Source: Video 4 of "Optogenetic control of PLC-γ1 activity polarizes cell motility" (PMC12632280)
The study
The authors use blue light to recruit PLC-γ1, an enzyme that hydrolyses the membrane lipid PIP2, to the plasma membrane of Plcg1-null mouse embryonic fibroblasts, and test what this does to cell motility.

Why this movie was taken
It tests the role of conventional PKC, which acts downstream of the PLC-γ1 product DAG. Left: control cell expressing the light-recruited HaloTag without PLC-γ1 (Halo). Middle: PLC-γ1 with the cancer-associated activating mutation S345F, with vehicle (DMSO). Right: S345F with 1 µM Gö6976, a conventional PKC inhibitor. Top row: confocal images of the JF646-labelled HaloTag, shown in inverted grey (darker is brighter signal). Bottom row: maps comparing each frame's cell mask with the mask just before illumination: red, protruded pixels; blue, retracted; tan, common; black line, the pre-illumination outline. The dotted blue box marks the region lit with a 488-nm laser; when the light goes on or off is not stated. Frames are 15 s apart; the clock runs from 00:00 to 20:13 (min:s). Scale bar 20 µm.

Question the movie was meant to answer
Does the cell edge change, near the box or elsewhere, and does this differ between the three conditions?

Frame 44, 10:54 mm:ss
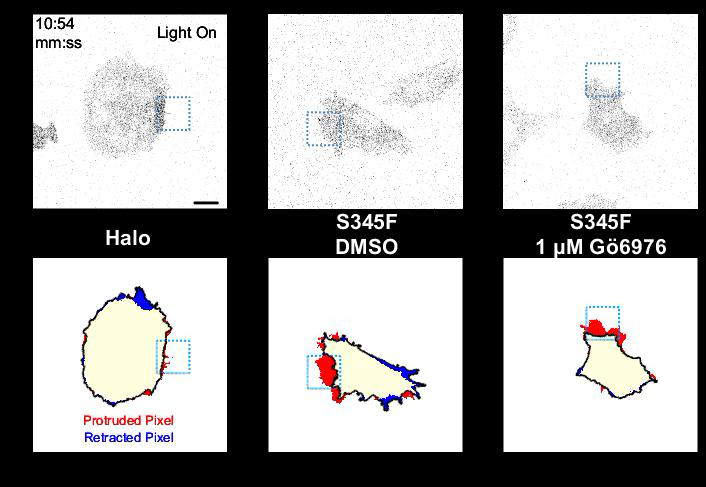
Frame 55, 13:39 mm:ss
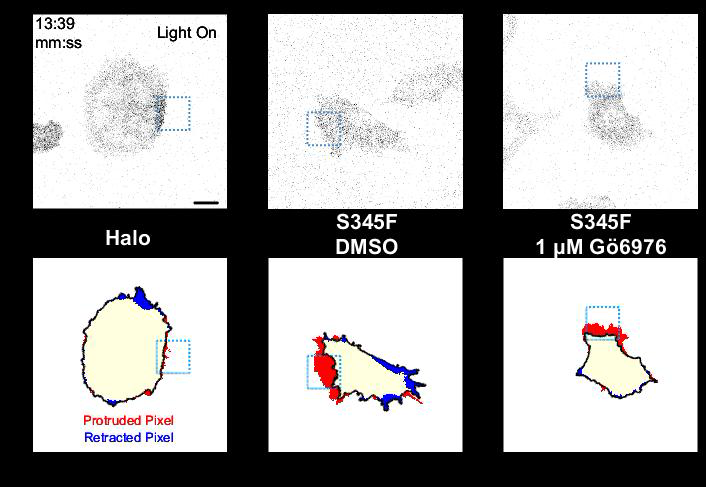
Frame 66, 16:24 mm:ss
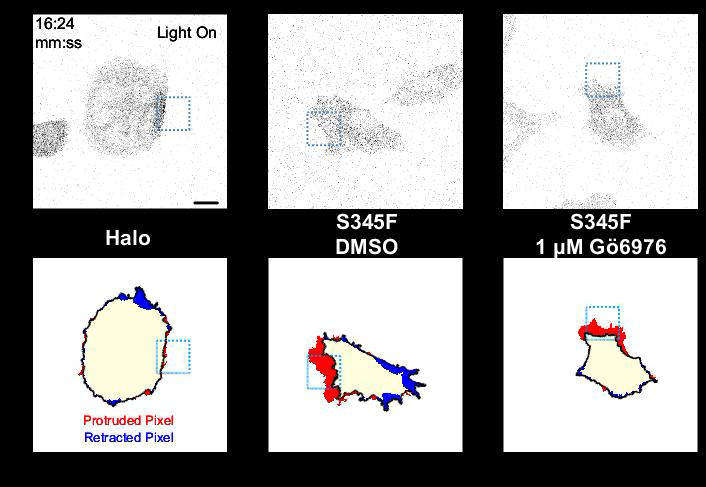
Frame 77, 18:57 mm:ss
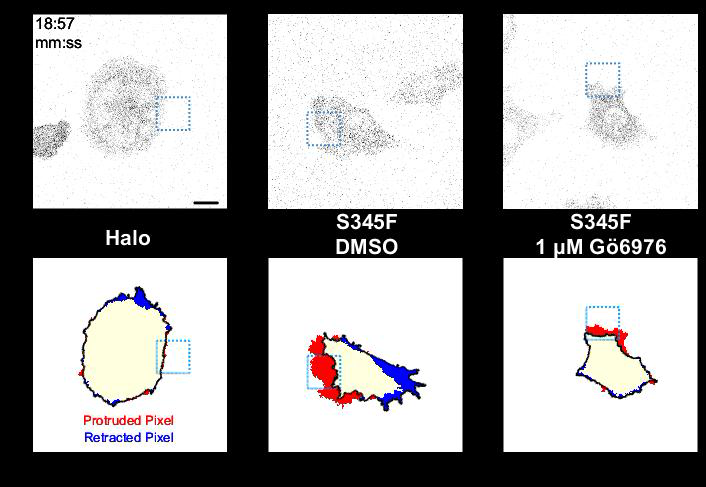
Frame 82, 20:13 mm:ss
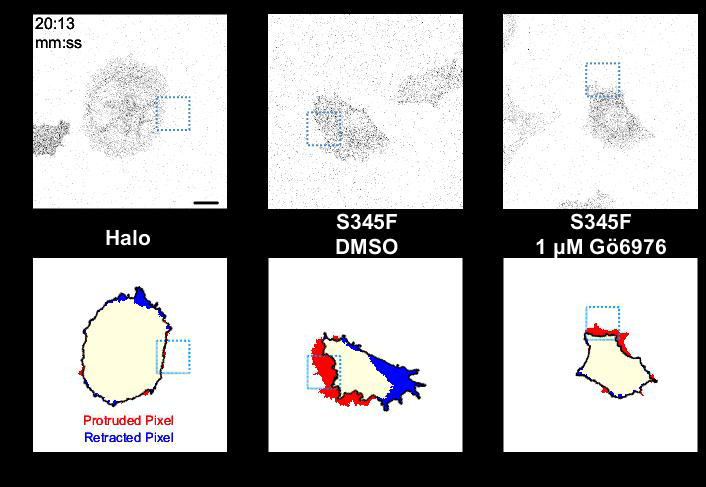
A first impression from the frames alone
Rear retraction speeds up after the light goes off, and continues while the front starts to recede. Seen: the lost area at the tapered end deepens from a narrow flank loss to most of the tail between 17:42 and 20:13. Earlier notes estimate about 35 µm² per minute just before light-off and about 100 µm² per minute after it. The Halo tag leaves the membrane within about a minute, and the DMSO front holds until about 18:57 and then slips back. If the rear were only pulled by the advancing front, it should not be fastest when the front stalls. Inference: PLC-γ1 signalling under light may partly restrain contraction, and this restraint may lift in the dark. Alternatively, stored rear contractility may be freed when the last tail adhesions fail. One cell cannot separate a light-off effect from chance timing of adhesion release.

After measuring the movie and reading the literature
Tail snaps in after light-off: cause unproven
In one fibroblast the tail pulls in about two to three times faster from roughly a minute after the light goes off, but only 1 of 6 comparable light-off events exceeds the speeds seen in that cell's own lit period, and another cell shows an equal burst while still lit.

What cannot be tested comes first: no comparable tail was kept lit past this time, and nothing in the movie marks adhesions, myosin or RhoA. The cause is therefore open; the event is not.

In the S345F DMSO cell the tapered tail is lost abruptly just after the light goes off. The 'Light On' label ends after frame 71. Tail area was lost at 32 µm²/min in frames 66-71 and 76 in frames 72-82; over all retracted pixels the change is 23 to 103. The first figure is low partly because retraction had almost paused at frames 59-65, after running at about 40. Raw fluorescence agrees: signal in the vanishing tail fell from 0.68 of cell-body level at frame 74 to nothing by frame 80, without drift.

The front was still gaining slightly until frame 77, and only then slipped back. The rear surge therefore was not set off by a stalled front, though it continued as the front receded.

Does darkness cause it? Counting this cell, 3 of 6 S345F light-off events are faster afterwards and 3 of 6 flat or slower; only this one exceeds its own lit range. Video 6's S345F cell surged to about 160 µm²/min while lit, an example of the refuting case the first reader named. Several results point the other way. That same cell sped up again after light-off, from about 39 to 87 on short windows; Video 2's first epoch is near the top of its lit changes; small rises also occur in WT and R48W cells. Mean rear area is straight through light-off in Fig. 4F (n = 17) but steepens slightly in Figs. 5F (n = 11) and 7E (n = 22), by eye.

Halo is a poor clock for S345F, which leaves the membrane about five times more slowly, with mean enrichment still about 1.4-fold at 20 min. Gö6976 and BAPTA mostly block rear retraction in light, which suggests promotion rather than restraint of the rear by PLC-γ1; this is inference.

The best account is abrupt detachment of a tapered tail in a polarised cell, near light-off by chance (about 65%). Adhesion failure is inferred. Abrupt trailing-edge retraction is stated to be usual in fibroblasts (PMC10881163, search opening only). The only paper opened is the source, which plots the event in Fig. 4D; no remark on dark-phase rear speed was found in the passages read. What is left as new is the timing, in one cell. Aligning individual rear curves from the existing cohorts to light-off would settle it.

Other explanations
(1) Light-off lifts a PLC-γ1 restraint on contraction, about 15%. FOR: timing here; 3 of 6 events faster after off; Fig. 7E about 20 to 30 µm²/min (n = 22) and Fig. 5F about 12 to 20 (n = 11), both eye-read. AGAINST: 3 of 6 not faster; Fig. 4F unchanged at about 11 (n = 17); S345F leaves slowly; Gö6976 and BAPTA mostly block rear retraction in light, suggesting PLC-γ1 signalling promotes it. (2) Light-off or end of 488-nm exposure acts without active PLC-γ1, about 5%. FOR: small rises above lit maximum in Video 6 WT (6.9 to 14.3) and Video 1 R48W (-0.3 to 12.2). AGAINST: Halo and H335A rears show no rise of note (0.7, 0.9, 0.1, -1.2 µm²/min after off). (3) Front-rear mechanical coupling, about 12%. FOR: flank gains as tail loses. AGAINST: front is not yet receding when the rear speeds up; total area then falls 2015 to 1869 µm². (4) Mask, bleaching or drift artefact of the rear, under 3%: raw tail signal vanishes. Loss of recruited label may bias the FRONT mask: mean Halo front steps up about 35 and down about 40 µm² with light.

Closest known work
Only one paper was opened: PMC12632280 (source). Same: this event is in Fig. 4D and mean rear retraction in the dark in Figs. 4F, 5F, 7E. Differs: no comment found on faster rear retraction after light-off. Seen only as search openings, not opened: PMC10881163, which states that fibroblasts make irregular, abrupt retractions of a narrow trailing edge, without this light tool; PMC6863396, rear retraction by low membrane tension, caveolae and RhoA in 3D matrix; PMC12113259, optogenetic RhoA GEF giving protrusion or retraction. PMC13225428 (published JCB version, named) not opened. Left as new: only the timing relative to light-off, in 1 cell, cause untested.

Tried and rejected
Mask artefact, bleaching, drift and repeated frames, rejected for the tail. A stalled front as trigger, rejected on order of events. Light-locked acceleration in every S345F cell: not found, 3 of 6 not faster. The rate measure does detect a burst we can see (Video 6, lit). The automatic label detector failed on Videos 1 and 2; last lit frames there (81; 82 and 198) come from label pixel counts. Whole-mask blue area, not a rear sector, was used for other cells. Published slopes are eye readings; no figure file was found in the data folder to digitise.

